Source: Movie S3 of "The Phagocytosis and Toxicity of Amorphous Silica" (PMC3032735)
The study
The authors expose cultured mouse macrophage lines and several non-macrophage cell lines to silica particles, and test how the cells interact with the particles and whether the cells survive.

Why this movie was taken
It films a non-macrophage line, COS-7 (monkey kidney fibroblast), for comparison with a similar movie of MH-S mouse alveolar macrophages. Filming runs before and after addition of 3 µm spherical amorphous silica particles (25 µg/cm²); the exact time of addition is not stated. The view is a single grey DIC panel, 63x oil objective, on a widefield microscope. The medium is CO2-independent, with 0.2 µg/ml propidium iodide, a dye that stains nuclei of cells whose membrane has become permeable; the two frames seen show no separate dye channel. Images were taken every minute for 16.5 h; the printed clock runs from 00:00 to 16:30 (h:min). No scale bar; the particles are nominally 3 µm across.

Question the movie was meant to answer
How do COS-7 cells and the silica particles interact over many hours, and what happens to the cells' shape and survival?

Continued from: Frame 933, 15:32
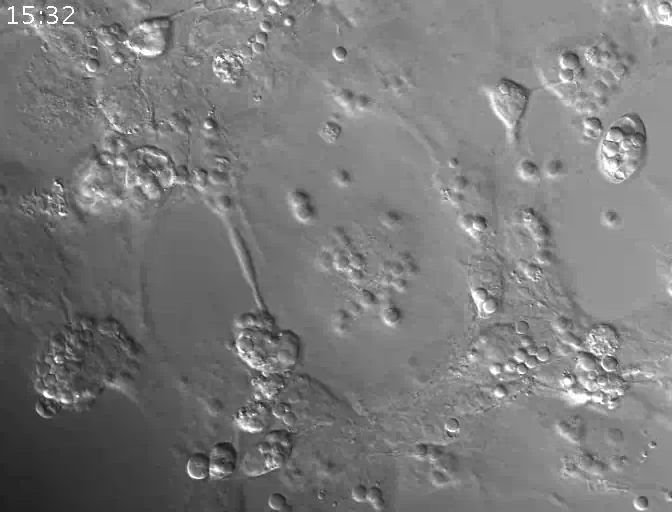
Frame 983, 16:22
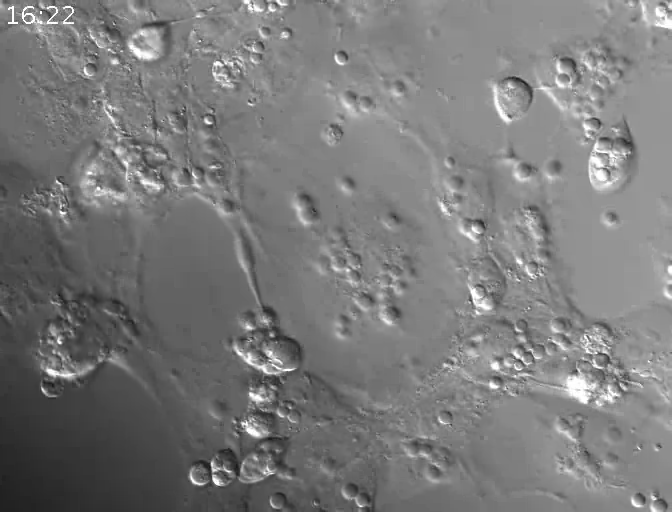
Contraction now draws one COS-7 cell off most of a remaining anchor. The pear-shaped cell at the upper right thins its tail from about 15:50 to a single faint fibre by 16:10 and becomes a compact, blunt body, leaving a small remnant beside the sphere pair. That suggests adhesion failing and the tail retracting, though the fibre still links cell to remnant, and the thin link to the sphere-laden neighbour persists. The pointed neighbour keeps both its tip and its spheres, so rounding is not synchronous.

The lower-left cell keeps pulling its rosette toward the angular cell, another one and a half sphere diameters. At the lower right, the silica-laden mass becomes more refractile, with a straight strand beside it from about 15:56, probably under tension. The mass below the tapered fold gains a larger, smooth lobe by 15:50, perhaps a bleb, and a small round inclusion shows in it by 16:22.

The two bodies at the lower margin persist without dispersing, but one shows internal compartments, so my simple bleb reading was too narrow; it may be a membrane-bound fragment holding material.

The central cell remains spread around steady silica groups. Rounding without membrane failure shown is not proof of death, and uptake remains unproven.

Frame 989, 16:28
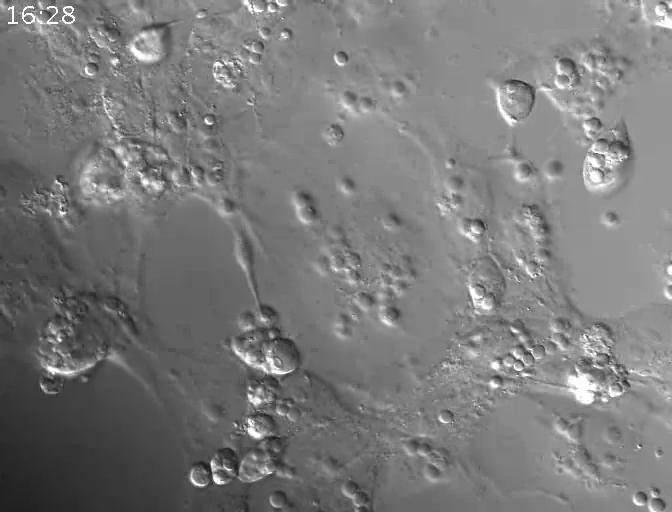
The COS-7 cells change little in these six minutes, which shows that the contracted bodies are stable, not collapsing. At the upper right, the compact cell stays blunt, with drawn-out corners where thin fibres hold it; one fibre still runs to the remnant beside the sphere pair, so it remains anchored. Its pointed neighbour shifts sideways by about a third of a sphere diameter, and the spheres inside its outline travel with it, again fitting firm attachment or uptake.

Below the tapered fold, the smooth lobe keeps its rounded shape and its small inclusion. It could be a bleb, a swollen vacuole or a rounded fragment. The lower-right mass holds its arrangement. The lower-left cell goes on creeping toward the angular cell with its rosette, at about the same 0.1 µm/min as before.

The central cell stays spread around its steady silica. After sixteen hours, COS-7 cells clearly gather silica, but their outcomes differ; neither uptake nor silica-caused death is established here.

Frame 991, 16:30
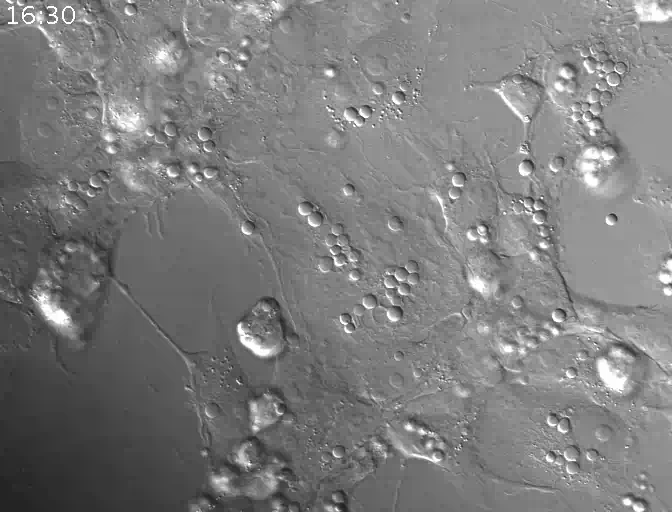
The surviving COS-7 cells end as a flat, adherent layer with silica lodged low in it, beneath or beside taller contracted bodies. Focus has dropped to the substrate: silica on bare ground and the central cell's groups turn sharp together, in the same plane as fine vesicles and thin edges. Such a low position fits embedding or uptake better than spheres perched high on the nuclear dome, but does not prove engulfment. The upper-right neighbour's spheres blur with its body, so they are held higher.

The 16:28 view, focused high, probably emphasised tall bodies and hid spread cytoplasm, so I may have overstated how general the contraction was. The compact upper-right cell is triangular here, its fibres confirming anchorage.

The lower-left rosette's cell is now a tall, blurred body about four sphere diameters nearer the angular cell, trailing a long strand across smooth, probably bare substrate, while silica on open ground has not moved. At its earlier pace that would take about two hours, so an unrecorded gap before this frame is the likeliest explanation; a disturbance is possible. Between it and the central cell lies a clear oval gap in the layer. Uptake and silica-caused death remain unproven.

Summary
COS-7 fibroblasts collected silica that settled on them, probably by binding spheres to the dorsal membrane and coupling them to rearward actin flow. At 00:00 the cells were spread, with two already rounded. Spheres arrived by sedimentation from about 00:02, mostly by 00:04. By 00:54 scattered spheres were converging beside nuclei, and the central cell held two perinuclear groups. An isolated sphere on open ground at the right stayed within one diameter of its place to 16:30, which argues against drift. Collection became local and slow by 07:12, with loads packed around or to one side of nuclei. Contraction and respreading continued throughout, as in the angular cell at the left. Strong rounding became conspicuous from about 13:00, a gap probably opened in the layer beside the central cell from about 14:00, and by 15:00 one small cell formed two smooth bodies. From 14:26 to 16:28 the lower-left cell carried its rosette about four sphere diameters toward the angular cell. At 16:30 the central cell was still flat around its silica, while several others were compact. The rosette's cell had then moved about four diameters more, too far for two minutes, so the last frame probably follows an unrecorded gap; its focus is also lower.

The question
The movie answers this partly. It clearly shows interaction: silica settles, then gathers near nuclei (00:54, 01:56, 07:12), and some cells carry it as they move or change shape (13:20, 15:32). Uptake is suggested by spheres kept inside the outline of a rounded cell and by the low position of the central cell's load at 16:30, but DIC cannot separate engulfment from firm surface attachment. Shape outcomes are mixed: the central cell stays spread to 16:30 despite its load, while others contract, some reversibly. Survival is answered least well. Many cells remain attached with no widespread blebbing, and the bodies at 15:32 suggest injury, but no propidium iodide signal is shown. Without an unexposed control, I cannot blame silica for late rounding.

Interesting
1. *Silica gathers around or to one side of nuclei.* Rosettes, columns and arcs (01:56, 07:12) could reflect centrosome-directed transport or spheres piling against the nuclear bulge from outside. I am confident of the pattern, not the cause. Label centrosome, membrane and lysosomes, then inhibit dynein or actin flow separately.

2. *Neighbouring spheres move differently.* Between 01:16 and 02:14 one sphere rode over the central cell's left group and left on the far side, and between 04:48 and 06:30 some spheres left a chain while others stayed. This could mean different adhesion, height, or contact with different cells. I am fairly sure the first sphere travelled above the group and moderately sure the coupling differs. Track spheres in three dimensions with labelled actin and membrane, and vary their protein coating.

3. *Similar loads, different shapes.* The central cell stays flat, while the silica-bearing cell at the right rounds (13:20) and then becomes pointed (15:32), so rounding need not mean death. Adhesion state or cell-cycle stage may matter. I am fairly sure of the difference and unsure of the cause. Film exposed and unexposed cells with propidium iodide, a cell-cycle reporter and labelled adhesions.

